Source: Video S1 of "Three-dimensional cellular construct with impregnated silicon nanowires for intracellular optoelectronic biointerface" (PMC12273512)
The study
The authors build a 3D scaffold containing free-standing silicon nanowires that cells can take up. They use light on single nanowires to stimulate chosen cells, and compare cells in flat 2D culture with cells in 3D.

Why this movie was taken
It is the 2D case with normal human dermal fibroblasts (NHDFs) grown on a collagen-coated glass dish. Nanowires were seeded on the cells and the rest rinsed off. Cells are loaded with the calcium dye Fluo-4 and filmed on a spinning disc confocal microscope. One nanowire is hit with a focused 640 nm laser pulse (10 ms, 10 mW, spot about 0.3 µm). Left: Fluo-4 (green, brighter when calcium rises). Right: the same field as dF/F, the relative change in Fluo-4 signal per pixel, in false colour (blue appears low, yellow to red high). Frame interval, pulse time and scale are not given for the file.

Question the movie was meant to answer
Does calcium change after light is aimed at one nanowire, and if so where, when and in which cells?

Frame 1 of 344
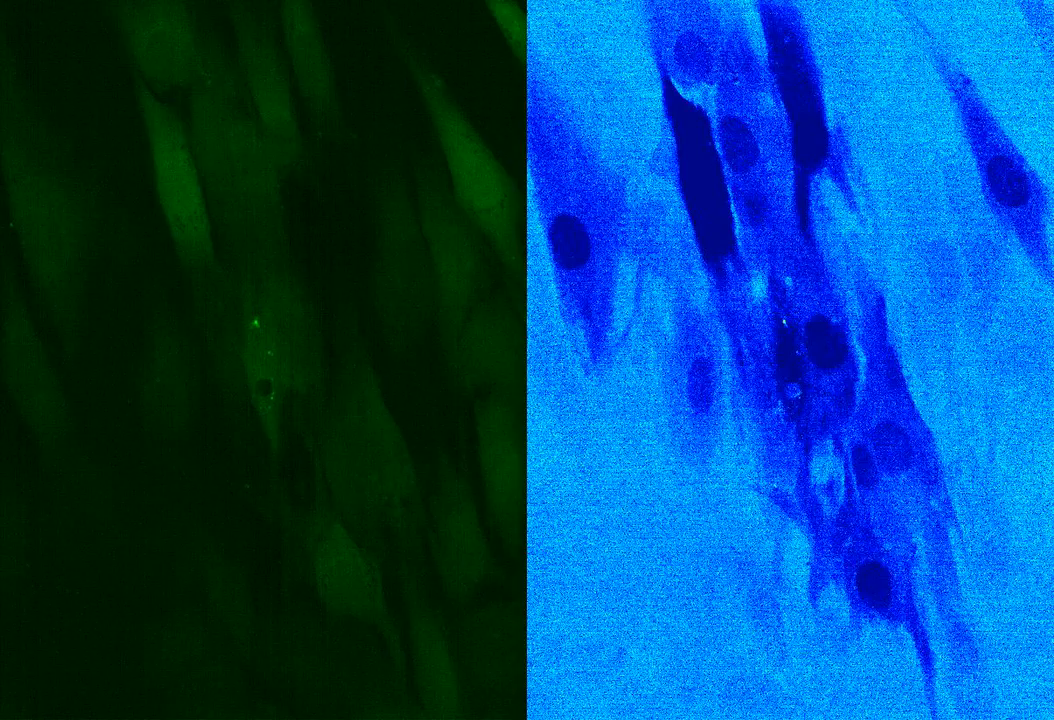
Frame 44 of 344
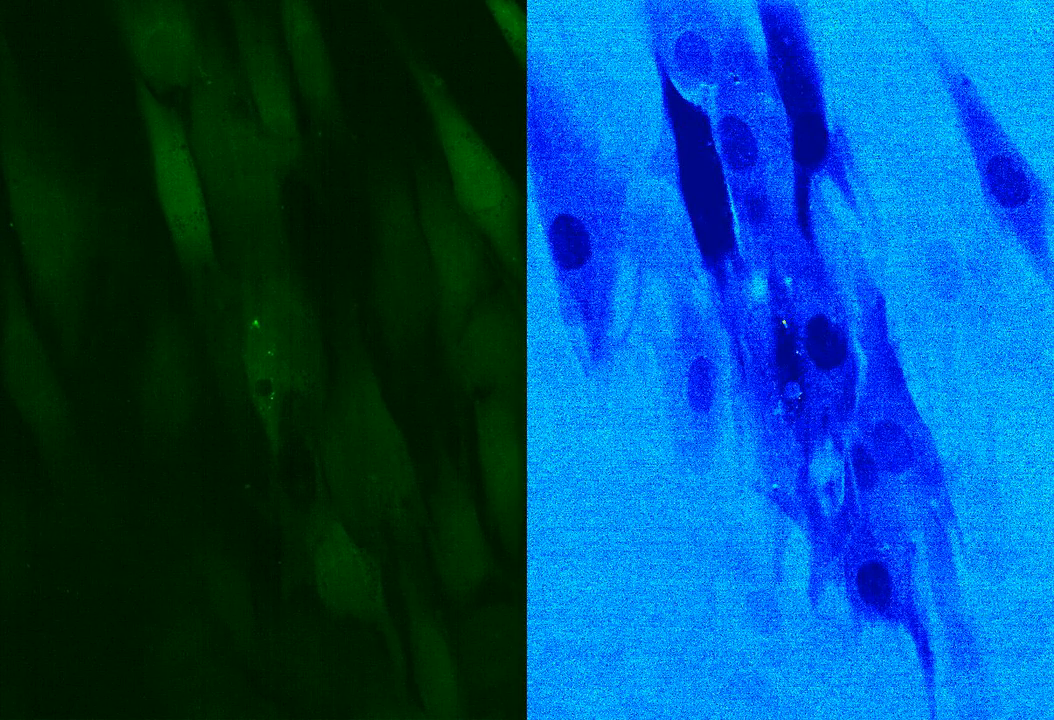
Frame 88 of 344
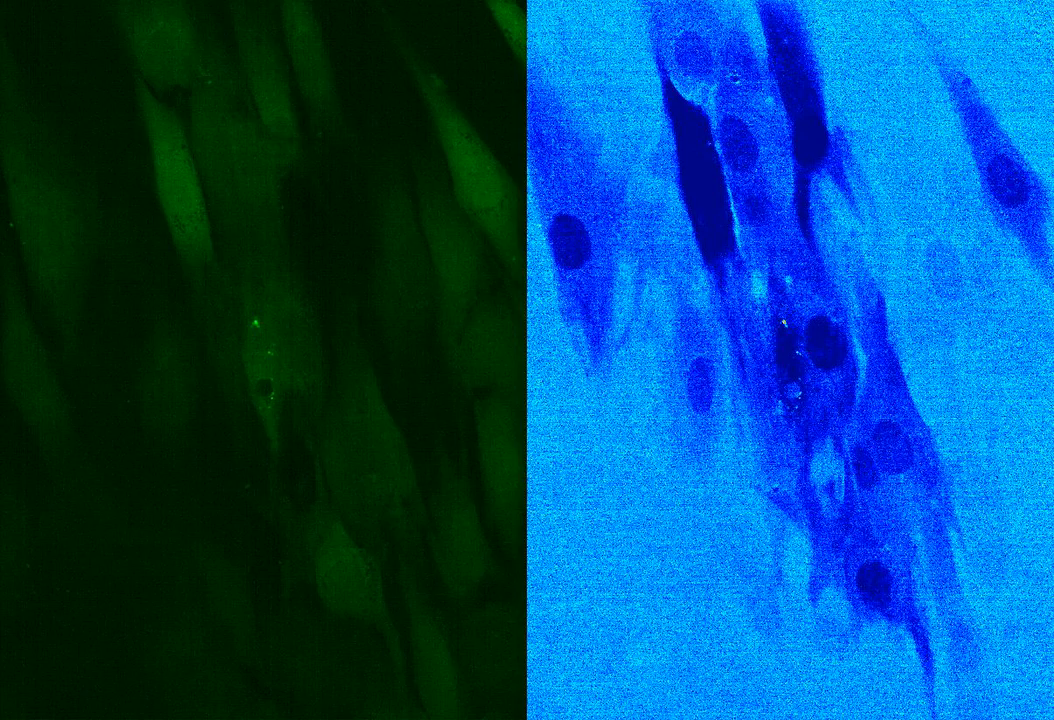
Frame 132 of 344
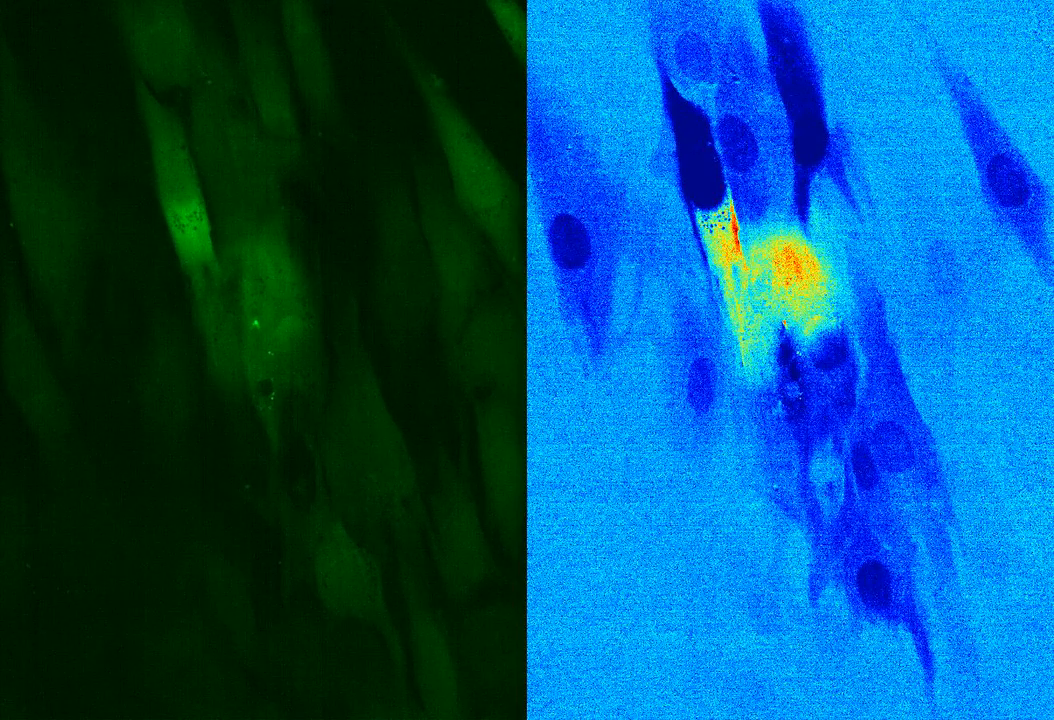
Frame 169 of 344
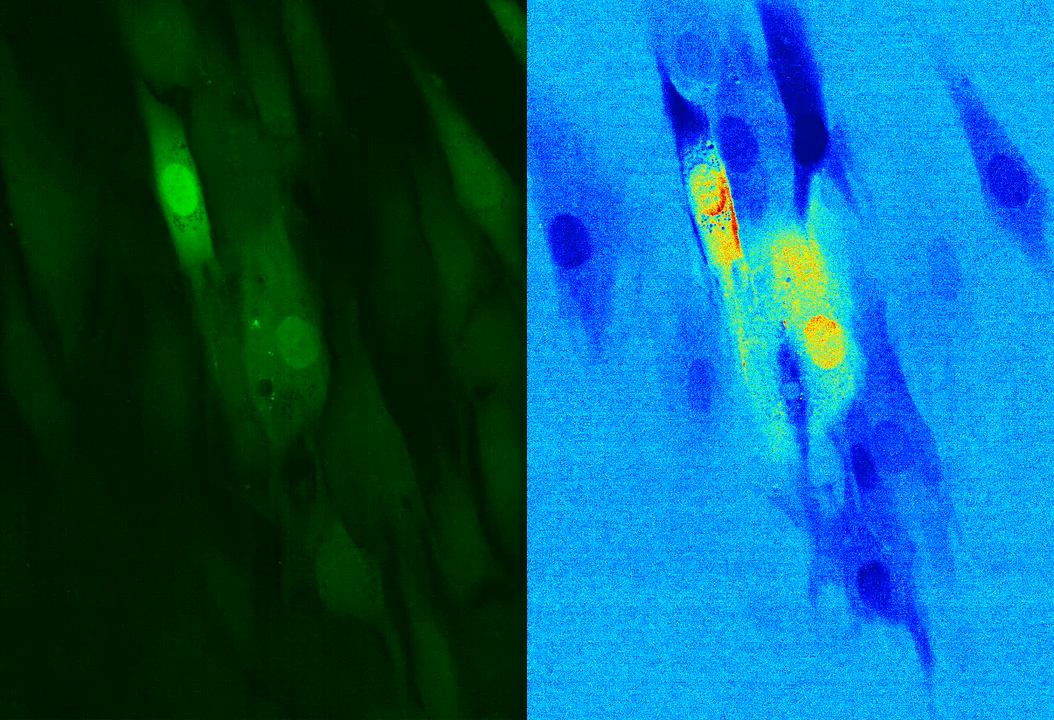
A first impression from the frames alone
The resting dF/F map already marks the centre of the later origin. In frames 1-108 a small patch reading near neutral, with a smaller spot beside it, sits inside low-reading cytoplasm. By eye, the round patch at frame 118 is centred on it, and the smaller spot lies about where the dark dye-excluding body appears by frame 148. If the reference includes later frames, as the notes argue, a site that rests near its own reference either gains little signal over the recording or later loses dye. That suggests local dye loss, retraction or a void at the target, and would locate the unmarked laser site without using the bright specks. A permanent gap or dye-poor structure at the cell contact is the main alternative.

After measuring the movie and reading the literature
Calcium origin holds a lasting dim patch
In one movie, the small spot where the laser was aimed at a nanowire looked like its surroundings beforehand, but from the first frame of the calcium wave it stayed about half as bright as the tissue around it, which may be a small local injury though that was not tested.

What could not be tested comes first: there is no pulse log, brightfield image, off-wire pulse or exclusion dye, and the static-mixing test was inconclusive. The count is one site in one movie; 0 of 3 other measured movies repeat it.

A small patch in the resting dF/F map does mark the centre of the later calcium wave, but it reflects what happens afterwards. It reads near neutral in every resting frame (index 75.5 against 43.9 around it). It lies about 4 px from the centroid of the first blob and, by my mapping of the rotated figure, near the nanowire arrow of Fig 5A. In raw Fluo-4 nothing is visible there at rest.

At the first response frame the ring rises about 3.7-fold and the patch core only 1.9-fold. The patch/ring ratio falls to 0.58 of rest and then stays near 0.5. Control placements in the same blob did not go below 0.93, though they overlap. The core ends slightly below rest (0.90). The resting map looks neutral there because its reference resembles late frames (correlation 0.86 against 0.75 for the whole-movie mean). The first reader was right about a late-weighted reference.

Local dye loss is my preferred reading (about 60%). If real, its persistence suggests a void, blister, coagulated or retracted cytoplasm, since free dye should diffuse back; this is inference. Against it, the patch did brighten at onset, and a fixed low-responding structure that matched its surroundings by chance would also give a flat ratio (about 30%). The site lies between cells that respond unequally.

The smaller spot is a different event. It brightens with the wave, then darkens from about frame 135 to below rest. It was already slightly dim, and partly refills in the focus blips, so a vesicle moving into focus is possible.

The published 80 ms image contains the pale spot without comment; the text names thermal poration among unstudied mechanisms. In the other movies, mmc5 has a weak core confounded by thickness, mmc3 a late loss as the pole seems to retract, mmc4 is too dim, and mmc6 was not measurable.

Laser injury that raises calcium from the injury site is known (PMC7895973). What is left as new is one lasting dim patch at one nanowire target: a caution that this 2D wave may include a wound response. Brightfield before and after, a dye-exclusion test and an off-wire pulse would settle it.

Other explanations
1. Fixed low-responding structure (gap, nanowire bundle, compartmentalised dye, autofluorescence) matching its surroundings at rest by chance, about 30%. FOR: the patch brightened at onset and its ratio steps once then stays nearly flat, as a non-responder in haze would; the static-mixing test did not exclude it, as control sites also failed. AGAINST: flat resting profile; core ends below rest; a static projection from early frames gives 20.9 late against 14.9 observed, with the caveat that such projections are unreliable here (it gave a negative value for the vacuole). A known dye-free vacuole is dark from the start (0.34).

2. Photobleaching of dye by the pulse, about 5%. AGAINST: no refill, and ~5 um against a 0.3 um focal spot. Bleaching of bound dye remains possible.

3. Focus shift or drift, about 5%. AGAINST: specks and distant cells stay in register; the focus blips look different. For the smaller spot this rival is live: a vesicle moving into focus could explain it.

4. dF/F map artefact: rejected for the dim patch, which is in raw Fluo-4; it does explain the resting appearance.

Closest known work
PMC12273512 (source, opened): same event, pale spot plotted without comment, poration named as a possibility. PMC7895973 (opened, selected passages): nearest other paper opened. MCF7 laser injury gives calcium measured radially from the injury site, and annexin A4 outlines a membrane hole closing within 5 s. Same: laser point injury with calcium from it. Differs: deliberate damage, no nanowire, hole seen by annexin. What is left as new: a lasting dim Fluo-4 patch at the target of one nanowire pulse. Abstracts only: PMC5090691 (laser-heated carbon nanotube film perforates a cell), PMC8058710 (laser cavitation bubbles trigger calcium), PMC3629559 (laser wounds start calcium waves in fly epidermis).

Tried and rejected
Rejected: visible resting precursor or visible fixed gap (flat raw Fluo-4 at rest); drift; clipping; a map reference taken at the blips or over the whole movie (a late reference fits best; a pre-pulse reference could not be correlated with the resting map but would make it uniform). Not supported: bright specks as laser site (brightest is ~40 px away). Inconclusive: static-mixing line test; automatic lowest-gain search (mask probably excluded the patch core). Not run: laser-log overlay, brightfield, off-wire pulse (no data).

